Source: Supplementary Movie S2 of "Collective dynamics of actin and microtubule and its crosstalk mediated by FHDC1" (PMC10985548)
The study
The authors use live imaging of the cortex of cultured rat mast cells (RBL-2H3) to study how actin and microtubules are coordinated there, and test the part played by formins, proteins that can nucleate actin filaments. FHDC1 is one of the formins expressed in these cells.

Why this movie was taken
To compare FHDC1 with microtubules in the same living cell. The cell co-expresses GFP-α-tubulin (microtubule marker) and mCherry-FHDC1 (full length). It is filmed by TIRF microscopy, which shows only fluorescence close to the glass, at 37°C. Left: GFP-α-tubulin; middle: mCherry-FHDC1, both in inverted grey (darker means more signal). Right: merge, tubulin cyan, FHDC1 magenta. No drug or knockdown is mentioned; whether this cell was antigen-stimulated is not stated. Acquired every 2 s; the printed clock runs from 0 to 300 s; the label gives playback as 80 times real time. Scale bar 10 µm.

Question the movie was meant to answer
Where are FHDC1 and α-tubulin at the cell cortex, how does each signal change over time, and how do the two compare?

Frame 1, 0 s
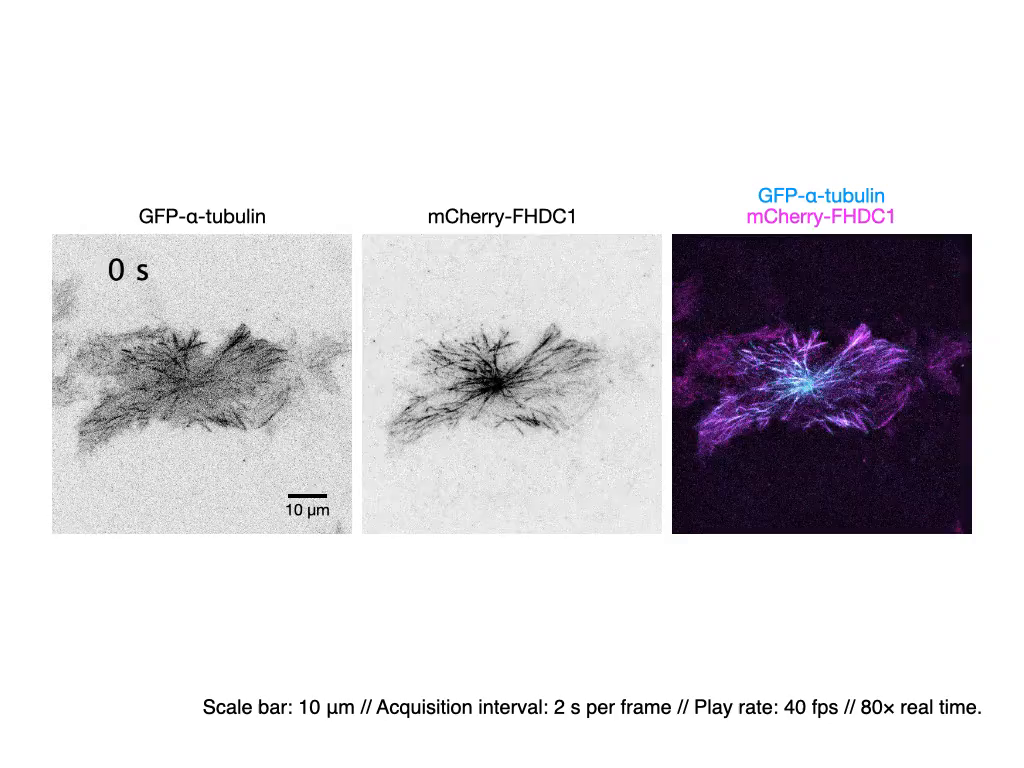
This mast cell's ventral cortex holds a radial microtubule array, and FHDC1 lies along much of it. Microtubules are polymers of α/β-tubulin that switch between growth and shrinkage; in mast cells they help carry secretory granules to the periphery (PMC8939832). Formins nucleate and elongate actin through their FH1 and FH2 domains. FHDC1 (also called INF1) additionally has a C-terminal microtubule-binding region, the endogenous protein sits on microtubules, and overexpressing it co-aligns, stabilises and acetylates them (PMC3480493), so it could link the two polymers. The experiment asks whether full-length FHDC1 at the cortex follows microtubules, and whether it stays with them as they change.

At the start the cell is well spread, and both markers trace fibres that converge on one central focus, probably the centrosome region, and fan out to the lobed margins. The shared tracks suggest that FHDC1 decorates the microtubule lattice along its length rather than only at tips. Thick strands may be bundles, possibly promoted by the expressed FHDC1. The panel labelled FHDC1 is strongest at the focus, while the panel labelled tubulin is relatively stronger peripherally and has a diffuse background; the merge assigns these patterns the other way round. In a companion recording of another cell with the same two markers, FHDC1 is relatively enriched over tubulin in the cell's centre, so the panel labels are probably right. One frame cannot show turnover, and actin is not labelled.

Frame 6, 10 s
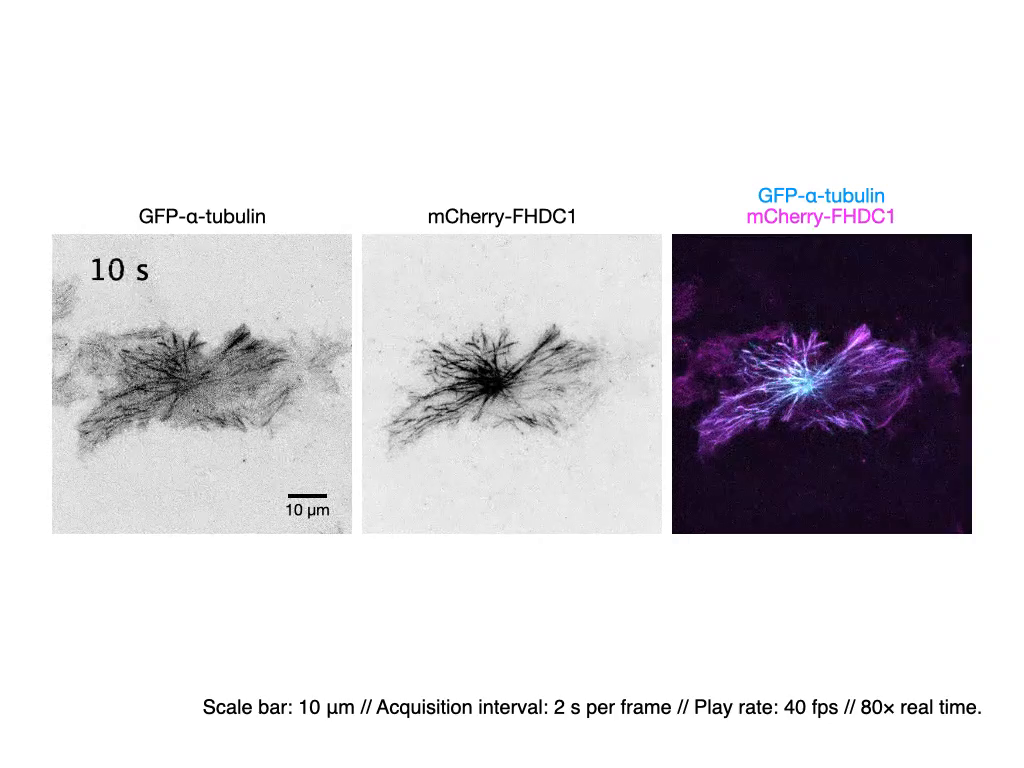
The array's hub and inner spokes strengthen at the ventral cortex over these 10 s, while the cell's outline and most of its long peripheral strands stay in place. Outside the focus, signal builds most along the spokes toward the lower lobe and the side above it, by about a fifth in the panel labelled FHDC1, and the hub and lower-lobe spokes also become clearer in the panel labelled tubulin. The flank below the hub does not gain. The simplest reading is that the centrosomal region and its proximal microtubules on that side are settling closer to the membrane. New FHDC1 binding or microtubule bundling could add to this, and a small tilt change would look similar in TIRF.

Plus ends in RBL-2H3 cells grow at about 0.57 µm/s (PMC8939832), and those in a companion recording at about 0.3 µm/s, so an unhindered end could add roughly 3 to 6 µm in 10 s. The persistence of the thick strands therefore fits stable or bundled polymer, perhaps favoured by expressed FHDC1. Individual tips cannot be followed here, so turnover within bundles remains possible.

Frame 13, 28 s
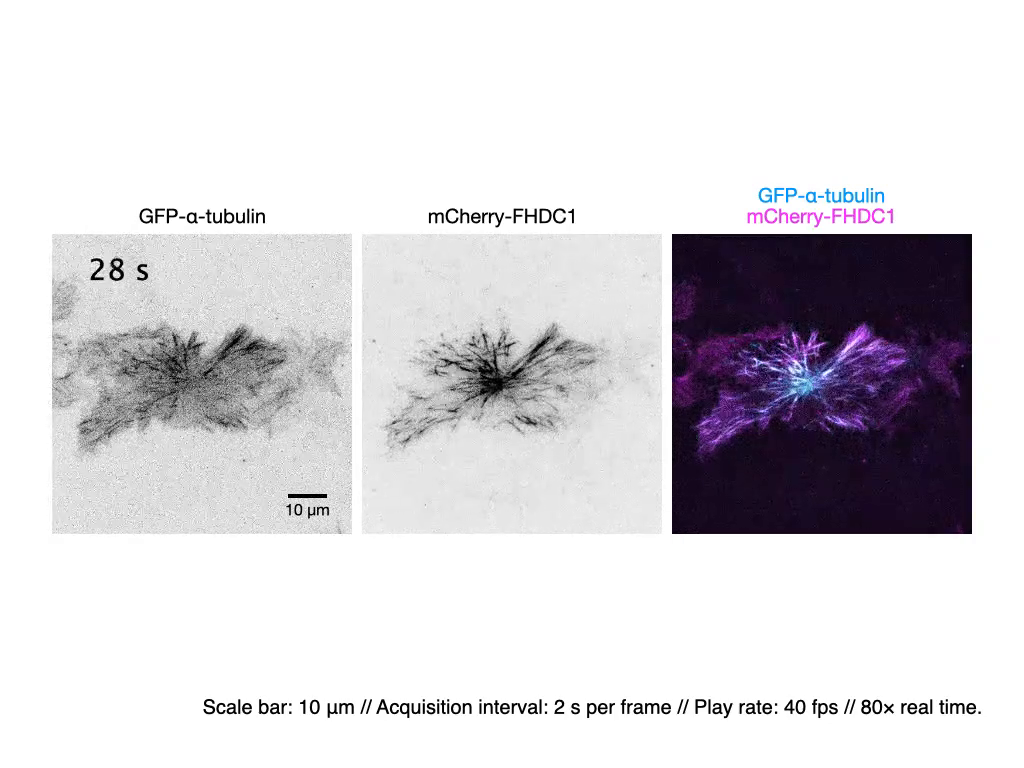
The inner part of the array loses contact with the ventral cortex on one side over these 18 s, reversing the earlier gain. The spokes from the hub toward the lower lobe lose about 30% of their signal in the panel labelled FHDC1 and about half that in the panel labelled tubulin, and the hub shrinks and thins in both. The thick bundle running into the upper lobe meanwhile strengthens slightly, and the cell's outline persists. Bleaching or a uniform focus drift would dim the whole array, so this one-sided loss more likely means that the proximal microtubules on the lower-lobe side are lifting out of the TIRF layer, perhaps pushed or pulled by cortical forces; tilt or partial depolymerisation remains possible.

The reversal weakens my earlier suggestion that new FHDC1 binding or bundling was building at the hub. Where strands remain, both markers still share tracks, which fits FHDC1 staying on the microtubule lattice as the array shifts. Some strands in the lower lobe now look shorter and broken, probably because only segments still touch the cortex.

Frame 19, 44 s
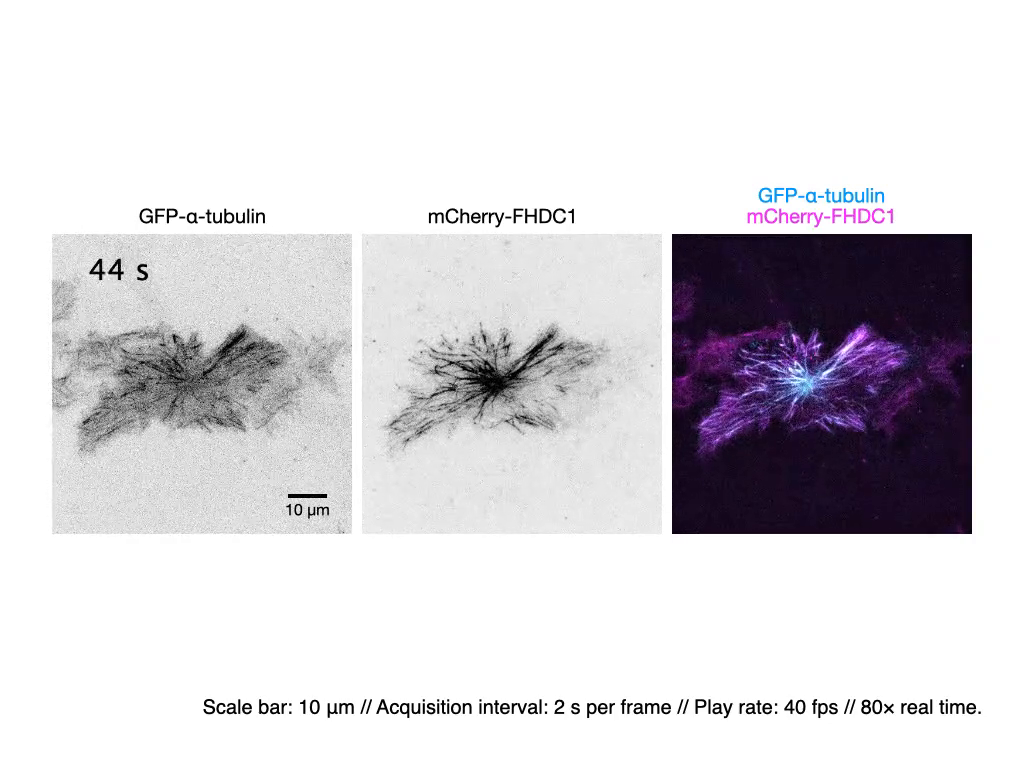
The microtubule array re-engages the ventral cortex unevenly over these 16 s, and its strands reorganise. The bundle into the upper lobe strengthens gradually, and spokes running from the hub toward the opposite, lower lobe become longer and more continuous. Meanwhile, several short, forked strands above the hub thin or break up. The clearest changes appear along shared tracks in both markers, so FHDC1 probably stays on the lattice as the microtubules shift, without a visible lead or lag.

Gains beside losses are hard to explain by a uniform focus change alone, although tilt could contribute. Microtubules may be bending toward the membrane, sliding together into bundles, or growing along existing tracks; at 0.3 to 0.6 µm/s, the range in RBL-2H3 cells (PMC8939832 and a companion recording), a plus end could add about 5 to 9 µm in this time. The rejoining of broken-looking strands fits my earlier idea that only segments were touching the cortex, but regrowth could also fill the gaps. The cell margin barely moves, so the rearrangement is internal.

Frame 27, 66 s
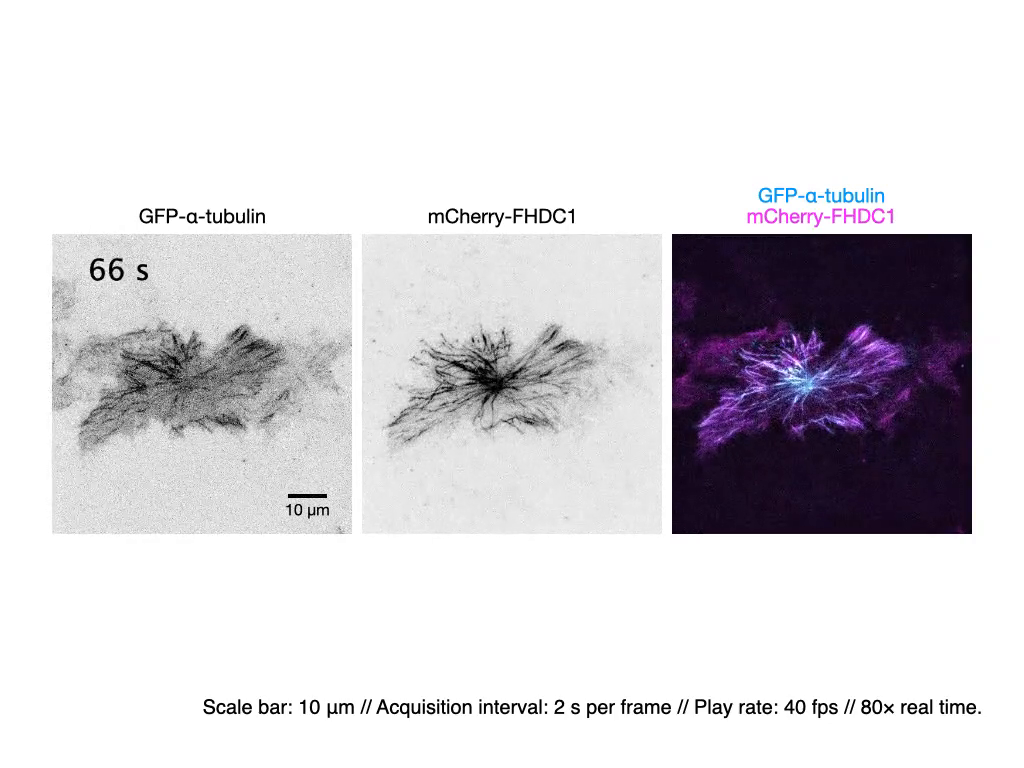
The mast cell's cortical microtubule array shifts its contact from one side of the hub to the other. The thick bundle into the upper lobe starts to weaken after 44 s but stays continuous until about 50 s. Its hub-side part then fades between about 50 and 56 s, leaving thinner, splayed strands and an outer segment that dims more slowly and persists. Meanwhile, strands across the hub, toward the opposite upper margin, strengthen, and curved spokes below the hub become clearer by 66 s.

Depolymerisation from plus ends, which normally point outward, should remove the outer end first, so the bundle has more likely lifted or come apart. This weakens my early idea of a stably bundled strand. Both markers change together, so FHDC1 still appears to stay on microtubules rather than cycle on and off independently.

Resting and stimulated RBL-2H3 cells can both carry travelling cortical waves (PMC11378572). In companion recordings of two other cells, cortical microtubule signal falls about 5 to 8 s after N-WASP, a promoter of actin nucleation, arrives at the same place. A similar wave could shift microtubule contact here, but neither actin nor N-WASP is labelled and stage tilt remains possible.

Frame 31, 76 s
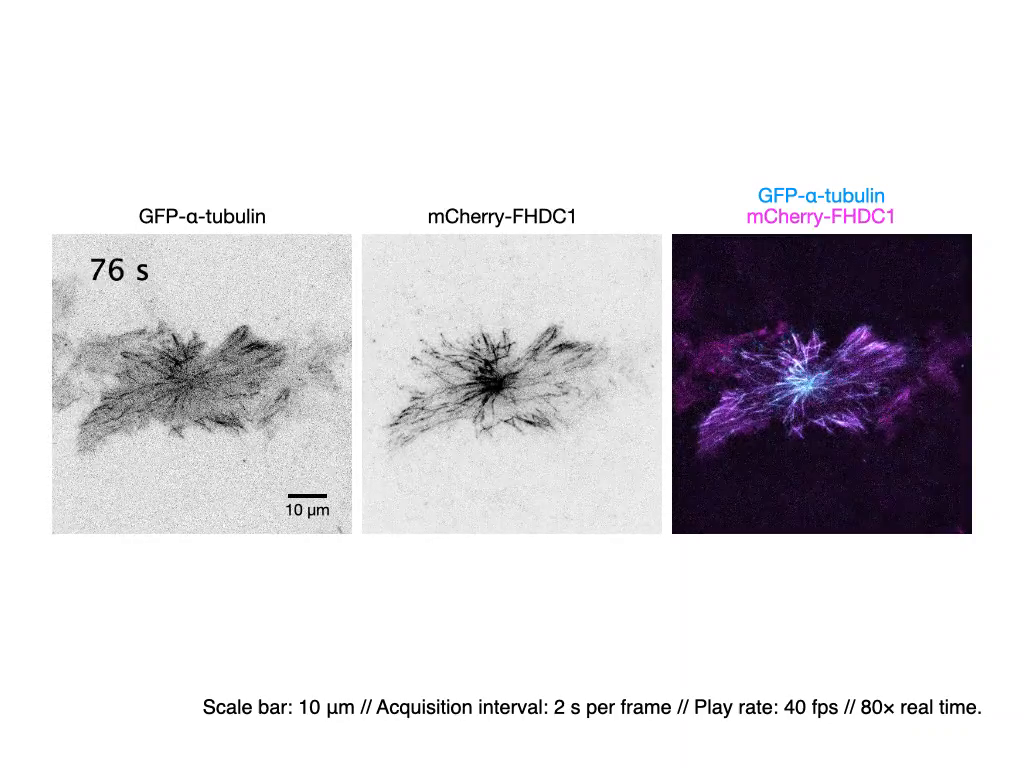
The microtubule array loosens again on the side where it had just strengthened. The dense strands between the hub and the opposite upper margin thin progressively from 66 to 74 s, leaving finer, more separate spokes, while the hub stays strong and the distal parts of the upper lobe's strands persist. The curved spokes below the hub also give way to shorter, straighter ones by about 72 s, suggesting that these microtubules bend, lift or are replaced within seconds.

Retention of the hub argues against a whole-cell focus change. Local detachment or unbundling is likely, although shrinkage of individual microtubules could contribute where no tips can be followed. The return of the earlier gain within about 10 s points to transient cortical contact rather than lasting stabilisation.

The clearest tracks remain shared by both markers, so there is still no sign of FHDC1 leaving microtubules independently. The cell's margin hardly moves, and whether cortical actin drives these shifts remains untested here.

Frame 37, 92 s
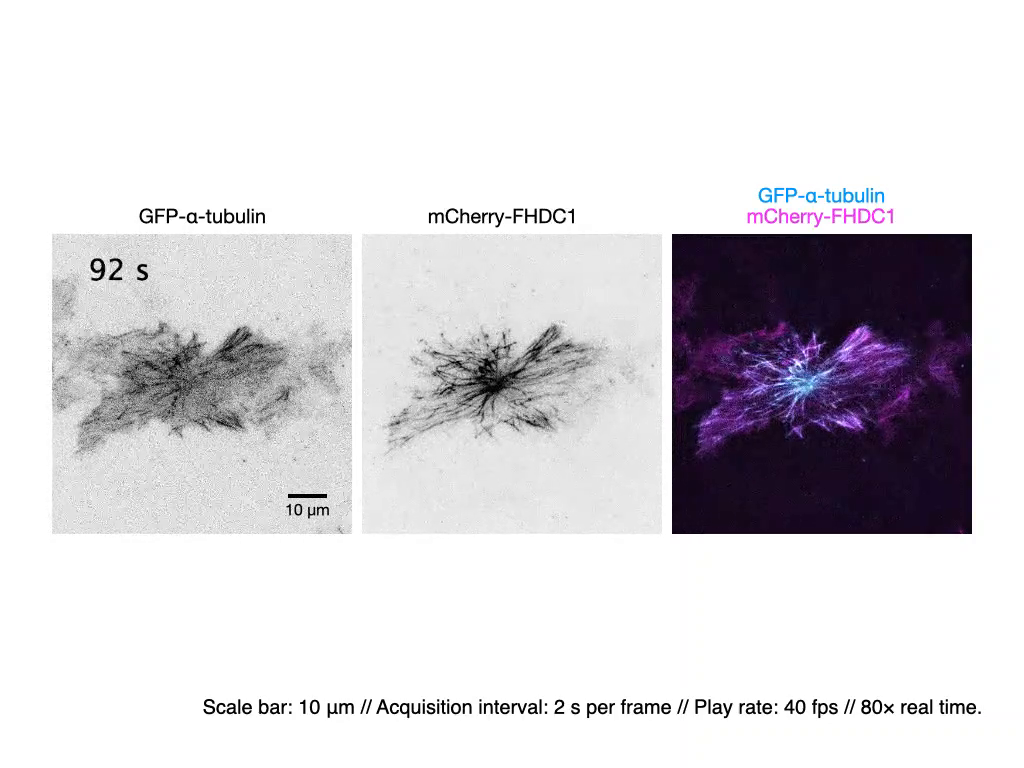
The microtubule array renews its contact with the ventral cortex near the hub and in the upper lobe, and the connection from the hub to the upper lobe that weakened before 66 s returns. The hub-side part of the upper-lobe bundle strengthens gradually, by about a fifth, so by 92 s thick, nearly unbroken strands again join the hub to the lobe. Inner strands toward the lower lobe become more continuous from about 88 s, and finer spokes on the side above it fill in. The lower lobe's outer strands instead thin by about 16%, as do the strands just above the hub.

The bundle returns along nearly its old path to meet an outer segment that never disappeared. This favours the earlier idea that its inner part had lifted or splayed, then settled back or re-bundled, over loss and complete regrowth. Plus-end growth, which could add 5 to 9 µm in this time, may still contribute. A focus shift is an unlikely main cause, because some sectors lose signal while others gain.

Both markers regain the clearest strands together, as expected if FHDC1 remains on microtubules, though this does not exclude rapid exchange. The nearly fixed cell margin suggests internal rearrangement rather than respreading.

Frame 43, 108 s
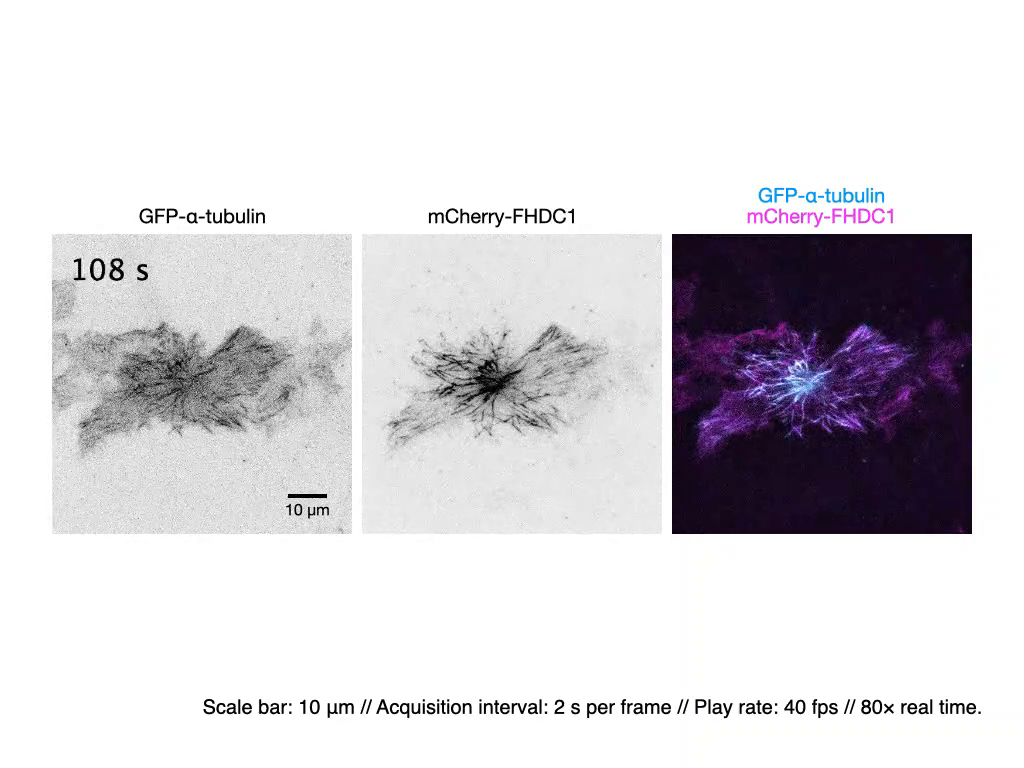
The microtubule array disengages from the upper lobe again while its hub stays close to the ventral cortex. The upper-lobe bundle remains strong until about 100 s, then opens into finer, separate strands by 108 s and loses roughly a quarter of its signal. Strands above the hub also thin. In the lower lobe the hub-side strands hold, while those in mid-lobe look finer and the outer ones stay sparse. Around the hub, short curved or looped strands become clearer. These may be microtubules buckled by motors or cortical flow, though overlapping filaments could look similar.

This second loss of the re-formed bundle favours reversible contact or bundling over lasting stabilisation. The persistent hub and inner lower lobe argue against uniform focus loss, but tilt or some shrinkage remains possible.

In the panel labelled tubulin, diffuse signal still fills both lobes as strands fade, so the membrane there probably remains near the glass. This qualifies my view that the two markers simply change together: they share filaments, but one also has a diffuse pool. The panel label makes it unpolymerised tubulin, which also fills the footprint of a companion cell expressing labelled tubulin without FHDC1, whereas the merge would make it FHDC1. FHDC1 release from microtubules cannot be inferred.

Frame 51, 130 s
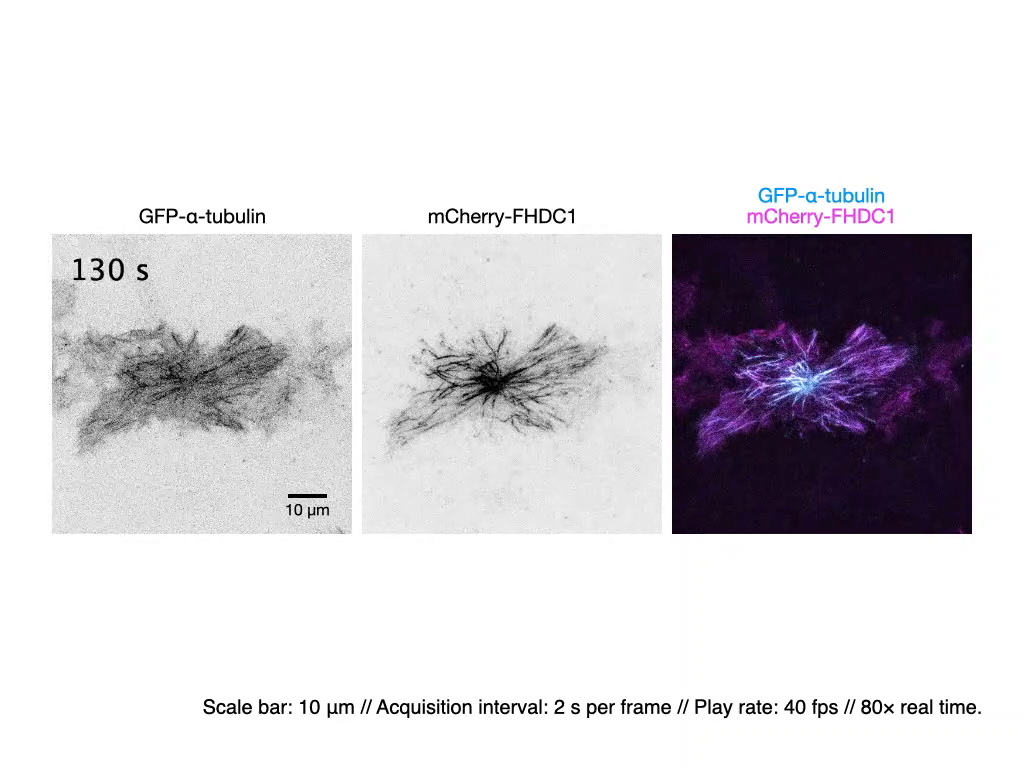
The microtubule array re-engages the ventral cortex in the upper lobe and on the flank below the hub. Contact in the upper lobe is poorest at about 112-116 s, when its strands are faint and fragmented. From about 120 s the hub darkens and long strands fill in toward the upper lobe, and by 130 s several nearly parallel strands link the hub to it as a looser fan. Straighter spokes extend over the flank, whose hub-side strands gain most. The lower lobe recovers only slightly in its outer part, and its hub-side strands remain weaker than at 108 s. Short loops around the hub give way to longer spokes, consistent with buckled microtubules being released or pulled straight.

The upper lobe recovers within about 15 s, largely along earlier paths, so microtubules settling back onto the membrane seem likelier than wholesale regrowth, though growth at 0.3 to 0.6 µm/s could extend many strands. The upper-lobe strands' main peaks so far lie roughly 35-50 s apart. RBL cells, resting or stimulated, can produce cortical waves (PMC11378572), with periods of about 40 s in one set of recovering cells, so a rhythmic cortex is a plausible driver, but unlabelled actin and possible focus oscillation leave this untested. Both markers regain the same strands, with no visible lead.

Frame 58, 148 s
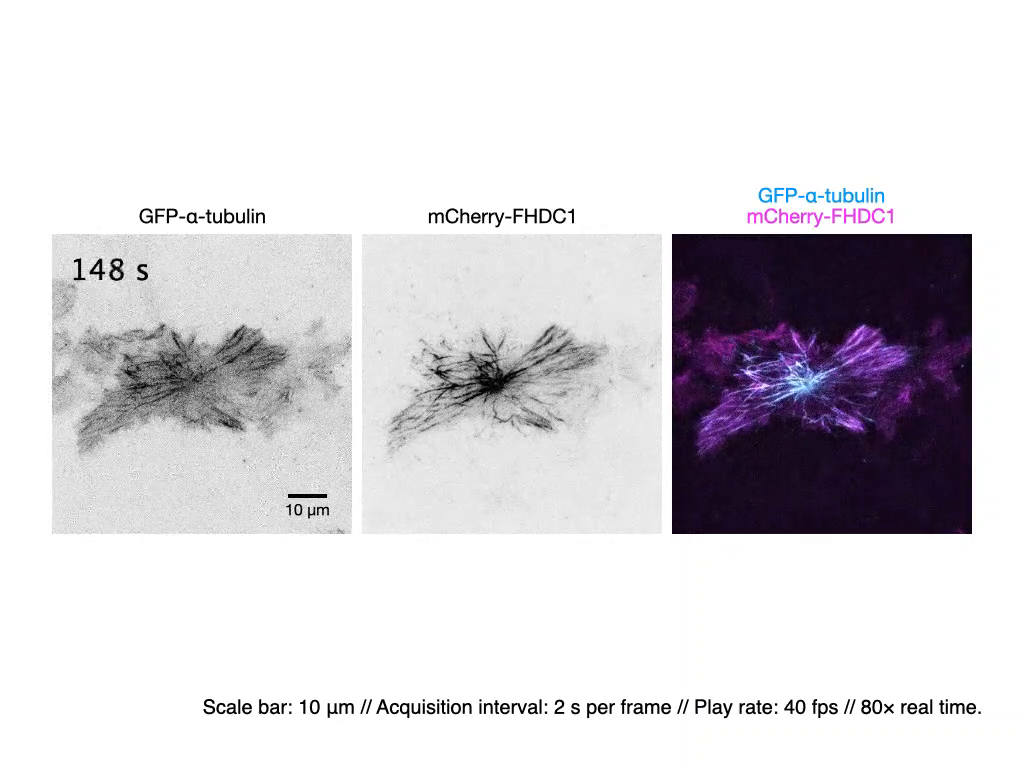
The microtubule array keeps its contact in both lobes but loses it along the flank between them, below the hub and toward the upper-lobe side. Strands into the upper lobe gather into a denser, coarser fan, and those toward the lower lobe become more continuous. On the flank, straight spokes present at 130 s gradually lose their hub-side parts from about 140 s. By 148 s a dense outer cluster remains near the margin, with a wavy strand below the hub.

An outer segment outlasting its inner part repeats what the upper-lobe bundle did before 66 s, and again fits lifting or bending better than plus-end shrinkage. The waviness suggests compression, perhaps by motors or cortical flow acting on microtubules held at the margin. Opposite changes in neighbouring sectors weaken focus oscillation as the sole cause, though tilt remains possible.

The surviving outer cluster and the lobe strands appear in both markers, so FHDC1 still seems to stay on the microtubules. The upper lobe's sustained strength makes the rhythm I suggested look only approximate.

